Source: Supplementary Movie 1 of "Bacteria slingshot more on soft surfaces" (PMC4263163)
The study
The authors film single Pseudomonas aeruginosa cells crawling with type-IV pili on glass grafted with PNIPAAM polymer chains. The layer is soft and fluid-like at 30 °C and collapsed and harder at 37 °C. They test whether surface softness affects crawling.

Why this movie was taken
It is the 30 °C example on the long-chain ("long-brush") surface; a companion movie shows 37 °C. The cell is a ΔfliM mutant, without flagellum, in a flow cell. Top: bright-field image with a clock in seconds; there is no fluorescent marker. The labels 1 and 2 appear to mark the two tracked cell poles; which is leading is not stated. Bottom: speed |V(t)| (µm/s) against time; the axis ends at 3. Line colours are added by analysis: blue for slow "pulling actions", red for fast "slingshots" (speed threshold 0.09 µm/s). Original imaging was 10 frames per second; the clock runs from 2 to 1301 s, about 3 s per movie frame. No scale bar.

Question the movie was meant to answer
How does a single cell move on this surface at 30 °C, and when do slow and fast movements occur?

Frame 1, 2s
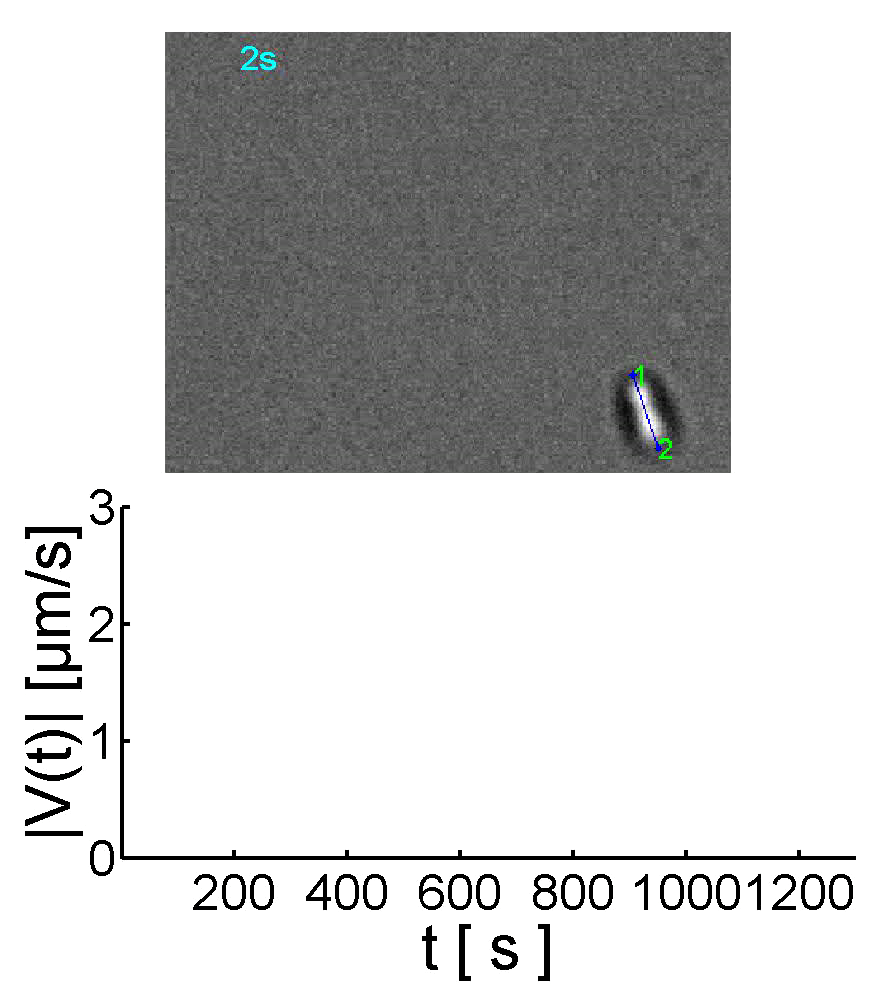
A single Pseudomonas aeruginosa rod lies on a swollen polymer layer, and any crawling it does should come from its type-IV pili, because the ΔfliM mutation removes the flagellum. In earlier work, these thin polar filaments are extended by the ATPase PilB, stick to the surface, and are reeled in by motors such as PilT, dragging the body forward. Several attached pili can pull against each other. Their balanced tension gives slow pulling; when one lets go, the stored tension is released and the body snaps quickly to a new position or angle, a slingshot. At 30 °C PNIPAAM is below its transition temperature (about 32 °C), so the hydrated chains are soft and mobile. The experiment asks how such a layer changes the grip and drag behind these two movements: it could offer pili a poorer anchor, or let the body slide more easily.

For now the cell lies flat, with both poles tracked along an elongated body and no neighbour in view to push or pull it. The speed plot is still empty, so neither movement nor leading pole can be assigned. Pili are too thin for bright-field, so their activity must be inferred from how the body moves.

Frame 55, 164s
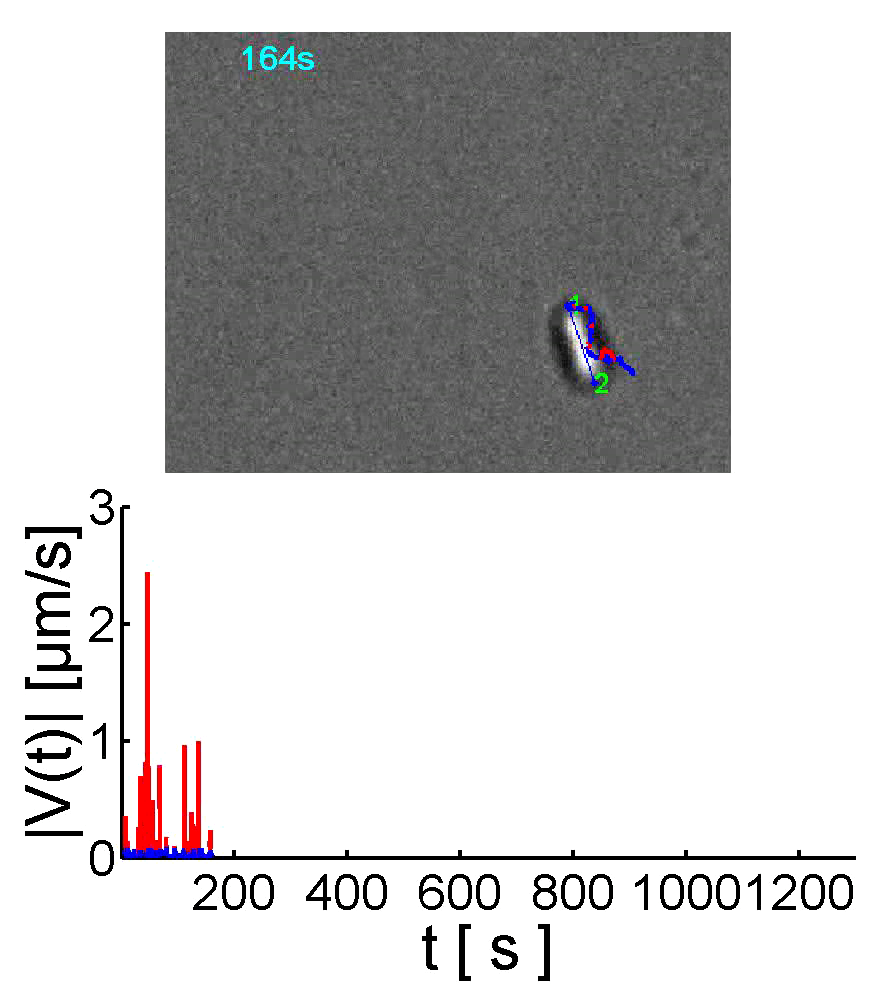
The cell is crawling with pole 1 in front, so its working pili are probably mainly at that pole. It has advanced slightly more than its pole-to-pole length, mostly through slow pulling that makes up nearly all of the baseline below 0.09 µm/s. This fits pili retracting steadily while others still hold and resist.

Brief slingshots interrupt the pulling in clusters, at about 30–70 s and 110–140 s. The largest, about 2.4 µm/s just before 50 s, costs ground: the body slips back by about 0.15 of a length and pole 2 swings sideways, turning the axis by about 10°. By 56 s pole 2 has swung most of the way back with a further snap. A pilus letting go at the front, with tension left in other attachments, would move the body this way, though detachment itself is unseen. Smaller turns come earlier, near 35 s. The cell then pulls mostly forward and, after 137 s, shifts sideways and swings back to its starting angle.

The pili therefore find usable anchors on the soft layer, and the body can both slide and pivot on it. Whether softness makes snaps faster or more frequent requires the 37 °C comparison.

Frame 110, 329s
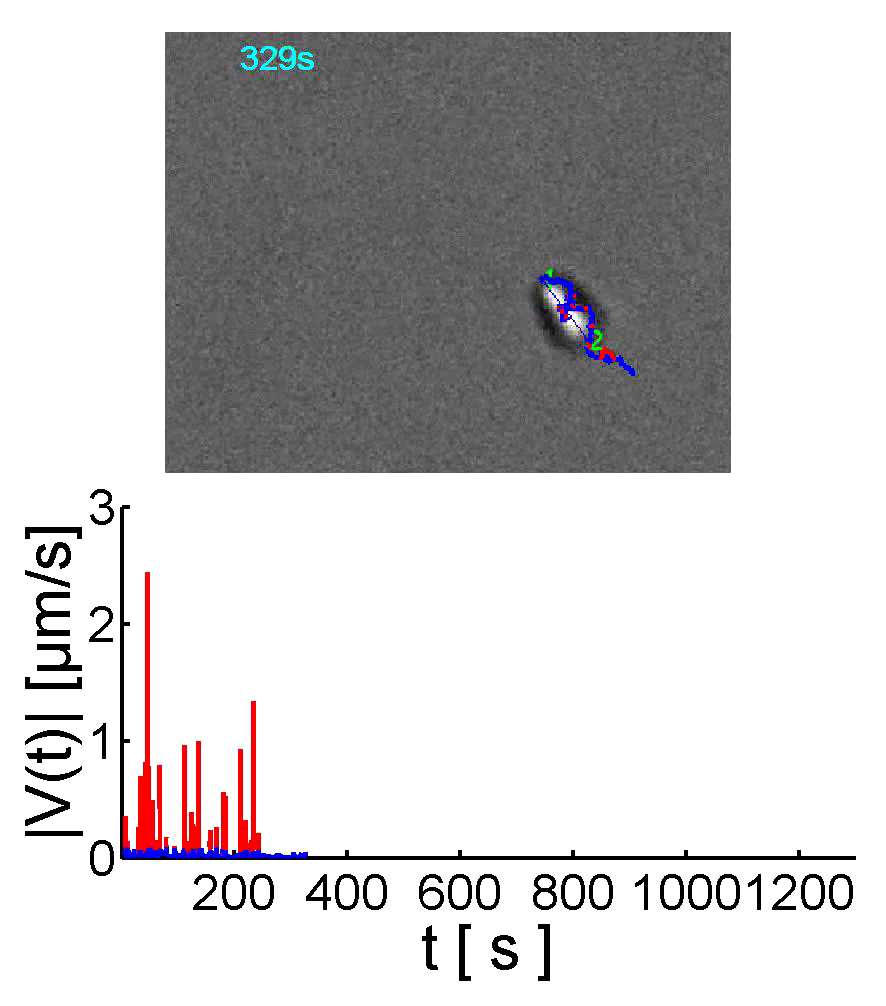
The cell goes from snapping with little progress to steady pulling. Until about 245 s slingshots keep recurring, the largest about 1.3 µm/s near 235 s, yet pole 1 ends almost where it was at 164 s. By 191 s both poles have slipped backward and the body has turned. By 248 s that loss is recovered, with pole 2 swung to the other side. Pili pulling in different directions and letting go in turn would reorient the cell this way. The backward slip suggests a rearward pull, from pili at pole 2 or a stretched tether, so pole 1 is probably not the only working end.

From about 245 s slingshots stop and slow-motion speeds fall too, but pole 1 still advances by nearly half a cell length, turning sideways after 302 s, while pole 2 follows. Pili there are probably retracting with their anchors holding, or slipping too gently to cause a snap. In this interval, slow pulling supplies most of the net travel, while slingshots mainly re-aim the body.

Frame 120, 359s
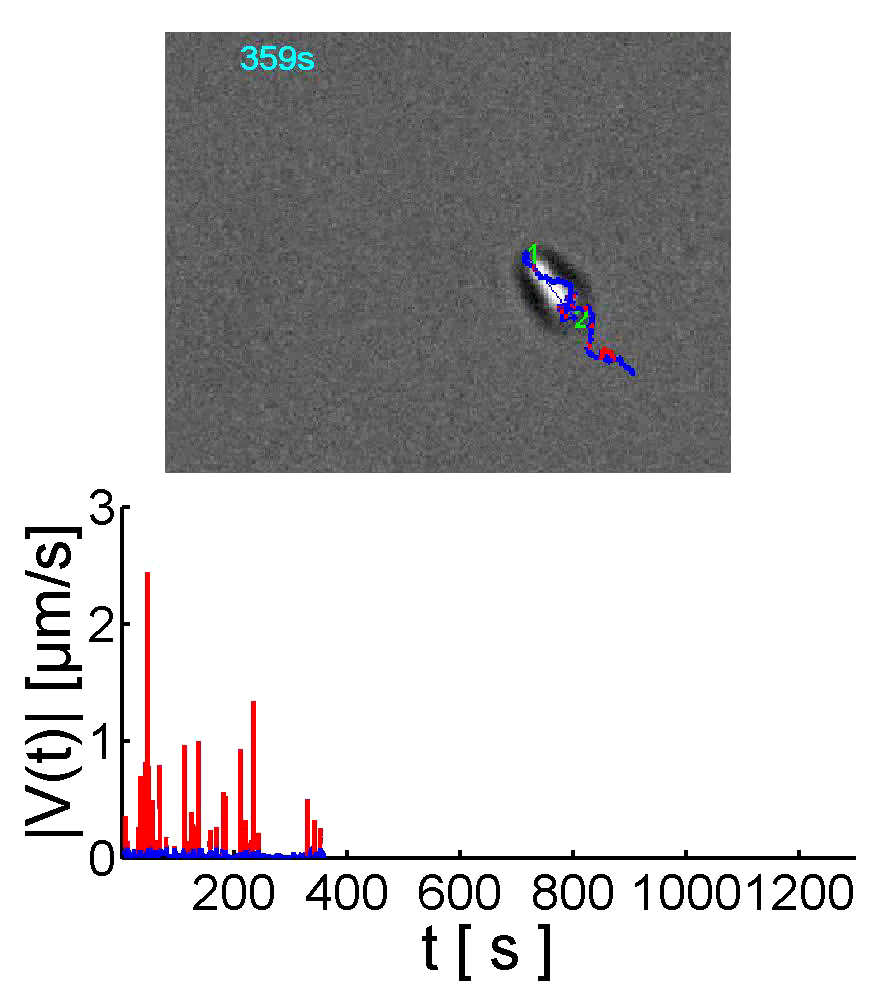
The quiet spell of about 85 s ends and the cell snaps again, now while gaining ground. Slingshots occur near 330, 342 and 353 s, falling from about 0.5 to 0.25 µm/s, and slow-pull speeds recover too. Pili have probably begun pulling against one another again. The smaller snaps could reflect less tension stored before each release, or more of the load kept by pili still attached.

Pole 1 advances by roughly a third of a pole-to-pole length, mostly by 344 s, and then slows. Pole 2 swings sideways by 344 s, then follows forward and back, returning the body nearly to its 329 s angle by 359 s. The second snap falls within that swing and the third at the start of the return, as expected if sideways pulls were released, though continued pulling could also straighten the body. Here the snaps accompany only temporary turning, so the earlier link between slingshots and lasting re-aiming does not hold for every cluster.

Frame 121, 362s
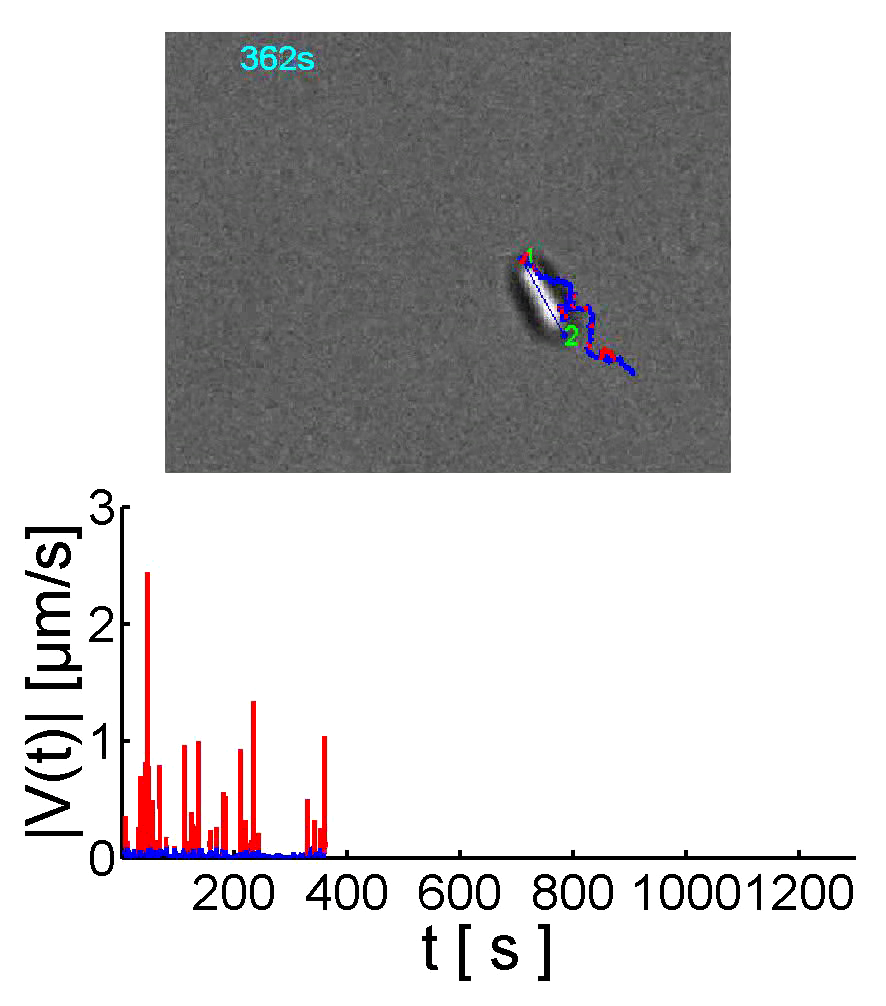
The cell makes a strong snap that turns the body without carrying it forward. A slingshot near 361 s reaches about 1.05 µm/s, the largest since 235 s, so the earlier falling series did not mean that the cell was running out of stored tension. Pole 1 shifts slightly sideways and backward, where its track records a short fast step, while pole 2 swings sideways and rearward by roughly a fifth of a pole-to-pole length. The axis turns about 10°.

Attached pili at pole 1 probably held as a pivot while a loaded pilus let go, leaving the remaining pulls to rotate the body into a new balance. A rearward pull from pili at pole 2 could also contribute, especially since pole 2 moves farthest. The projected body also looks slightly longer, so pole 2 may have been tilted before, though tracking error could explain this. The snap re-aims the cell again, but whether the new angle lasts is not yet visible.

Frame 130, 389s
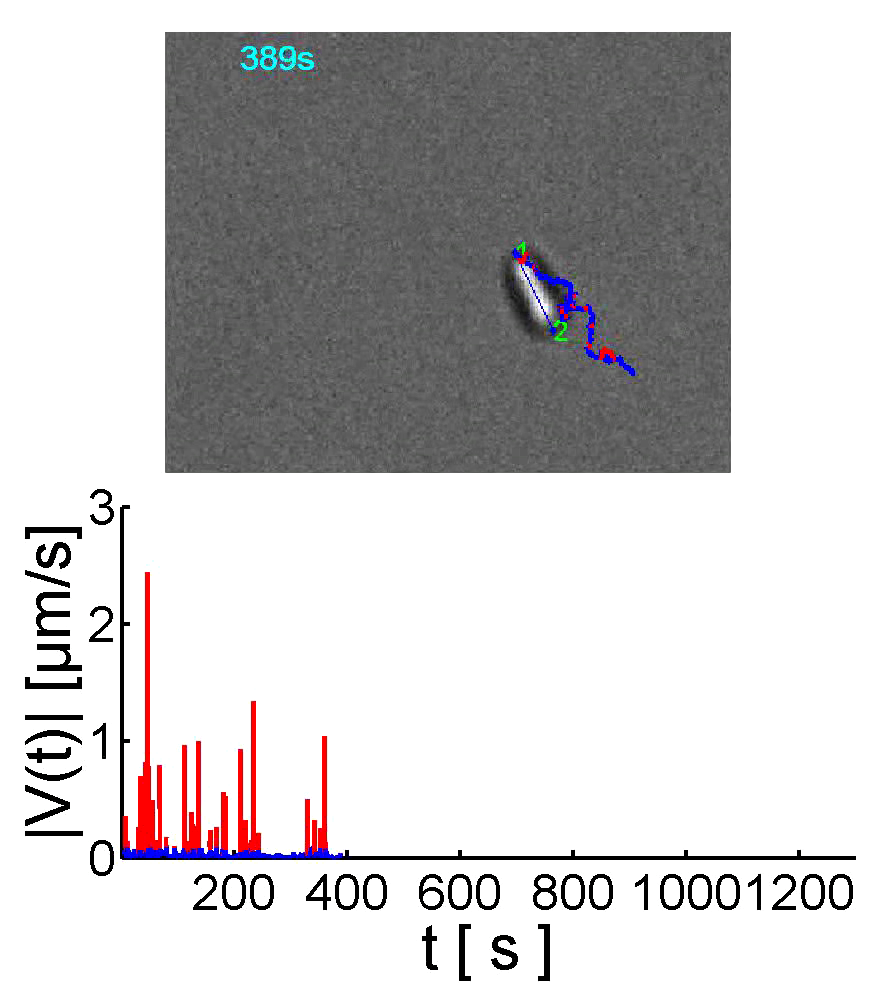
The cell makes one short forward slide and then nearly stalls, holding the angle set by the last snap. By 368 s both poles have moved together by about a tenth of a pole-to-pole length, obliquely to the long axis, and from then to 389 s they barely move. No new slingshot appears and slow-pull speeds sink close to zero. The body axis stays within a few degrees of its 362 s angle, so this time the snap left a reorientation that lasts at least this long.

The early slide fits pili at pole 1 reeling in after the release until the remaining pulls balanced. The stall could then be a deadlock of opposing, tensed pili, or a pause with few pili retracting and the body held by its own adhesion; these look alike without seeing pili. A renewed snap would favour stored tension, though new pili could also build it. Unlike the quiet spell from 245 s, which carried the cell forward, this one gains almost no ground after 368 s, so absence of snaps does not by itself mean productive pulling.

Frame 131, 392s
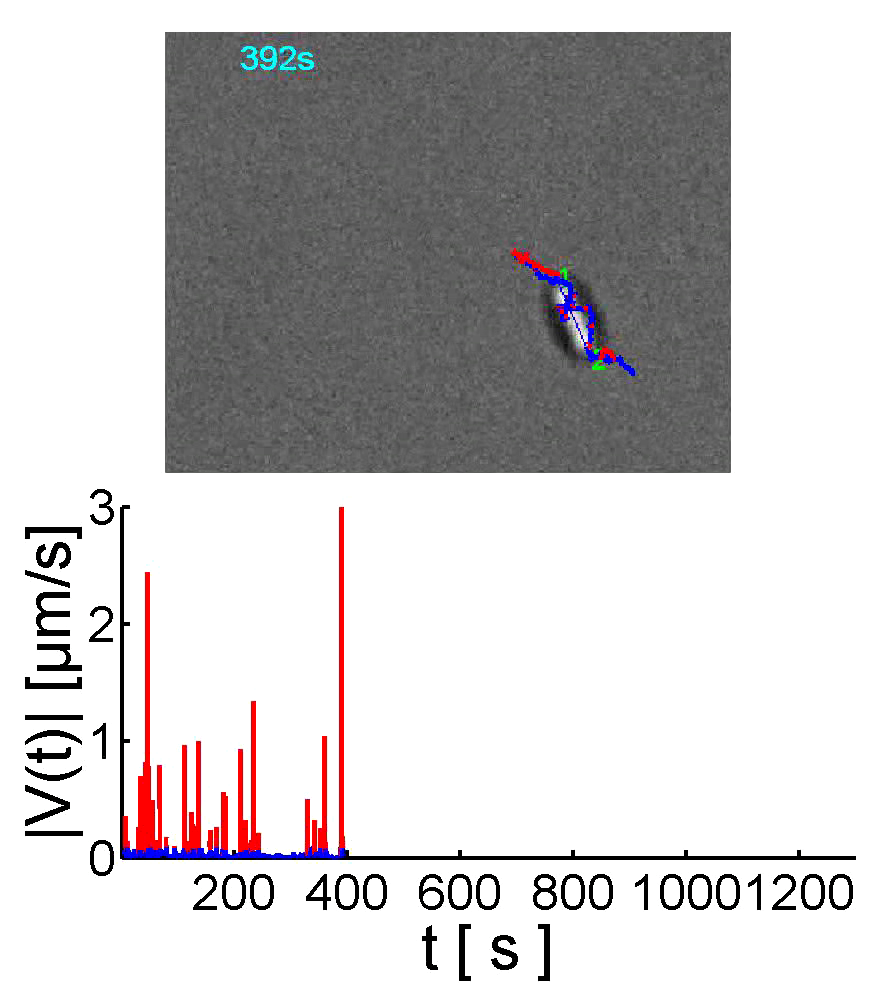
The stalled cell suddenly snaps backward. Both poles shift together by slightly more than half a pole-to-pole length, obliquely toward the pole 2 side, and the axis turns only a few degrees. Speed reaches the top of the plot, at least 3 µm/s, the fastest slingshot so far. In other work, pili retract at roughly 0.5–1 µm/s, so motor pulling alone is unlikely to explain this.

Holding pili at pole 1 probably let go, allowing a loaded rearward connection, either pili at pole 2 or a stretched tether, to recoil. This favours the tense deadlock over a passive rest, although tension could have built late, and flow pushing a briefly loosened body remains possible. The near-parallel shift suggests that no firm pivot remained, and the soft layer may have let the body slide easily.

Pole 1 loses more than all the ground gained since 329 s, so slingshots do not only re-aim the cell, as the 329 s note suggested: they can also carry it bodily backward.

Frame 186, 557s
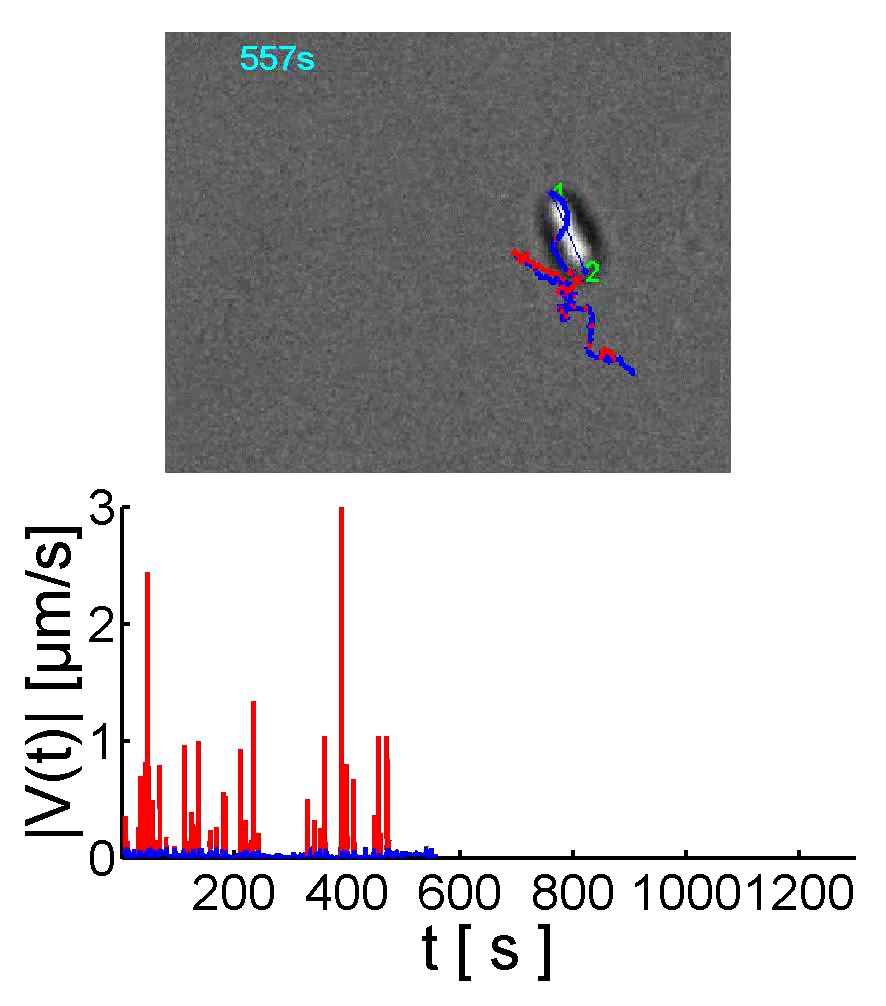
The cell recovers from its backward recoil and settles into its longest steady advance so far, still led by pole 1. By 419 s it has slipped rearward by about another third of a pole-to-pole length, with slingshots near 400 and 412 s, and then it nearly stalls. Two further snaps, near 449 and 458 s, bring it almost nothing. Then one snap of about 1 µm/s near 472 s throws pole 1 obliquely forward by over a quarter of a length, recovering much of the slip in a single event. A rearward connection probably gave way there, letting tensed pili at pole 1 pull the body on; snaps of similar speed can therefore be idle or productive, depending on what still holds.

After about 473 s clear slingshots cease, yet the cell glides forward by about a full length, on a new course rather than back along its lost path. Slow speeds rise toward the threshold near 545 s. The recoil was therefore not a lasting reversal of polarity. Pole 1 weaves and the axis turns about 10° and back without a clear snap, so gradual shifts in pulling among several pili probably steer too. Fewer opposing attachments, or pili slipping gently on the mobile chains, could explain the smoothness.

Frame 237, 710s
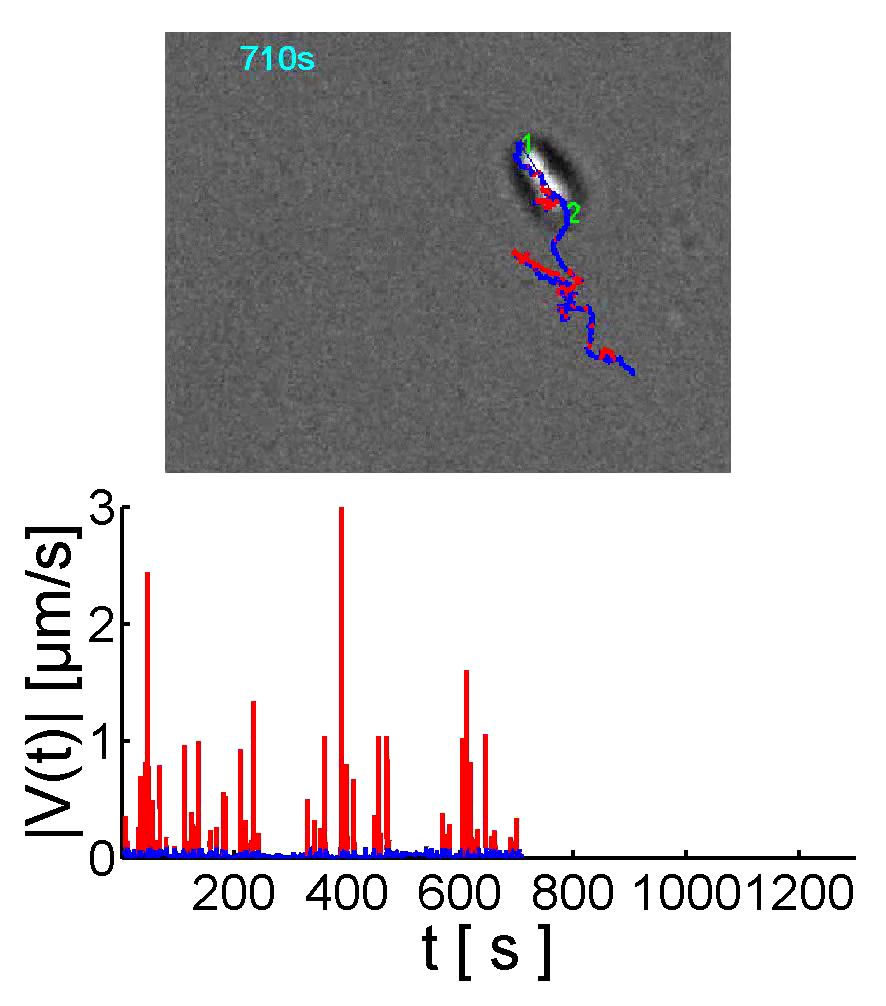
The cell's smooth glide gives way to a tug-of-war, and forward progress then resumes. From about 570 s slingshots return. By 584 s pole 1 has swung sideways by about a fifth of a pole-to-pole length. Near 604 s a snap of about 1 µm/s swings it back across and slides the body rearward by 0.1–0.15 of a length. A snap of about 1.6 µm/s near 611 s throws pole 1 out and back again, and further snaps up to about 0.8 µm/s by 620 s return it once more. By 632 s pole 1 is almost where it began. Pili anchored in different directions probably released in turn, each handing the body to those still holding.

After 632 s pole 1 advances by about two-thirds of a length. Slow pulling makes most of this track, though a slingshot near 645 s accompanies the move. Between 686 and 710 s pole 2 swings sideways by over a third of a length while pole 1 creeps forward, turning the axis by 15–20°. The only clear snap then is small, about 0.35 µm/s near 700 s, so continued pulling with pole 1 as a loose pivot may have contributed. Whether this angle lasts is not yet visible.

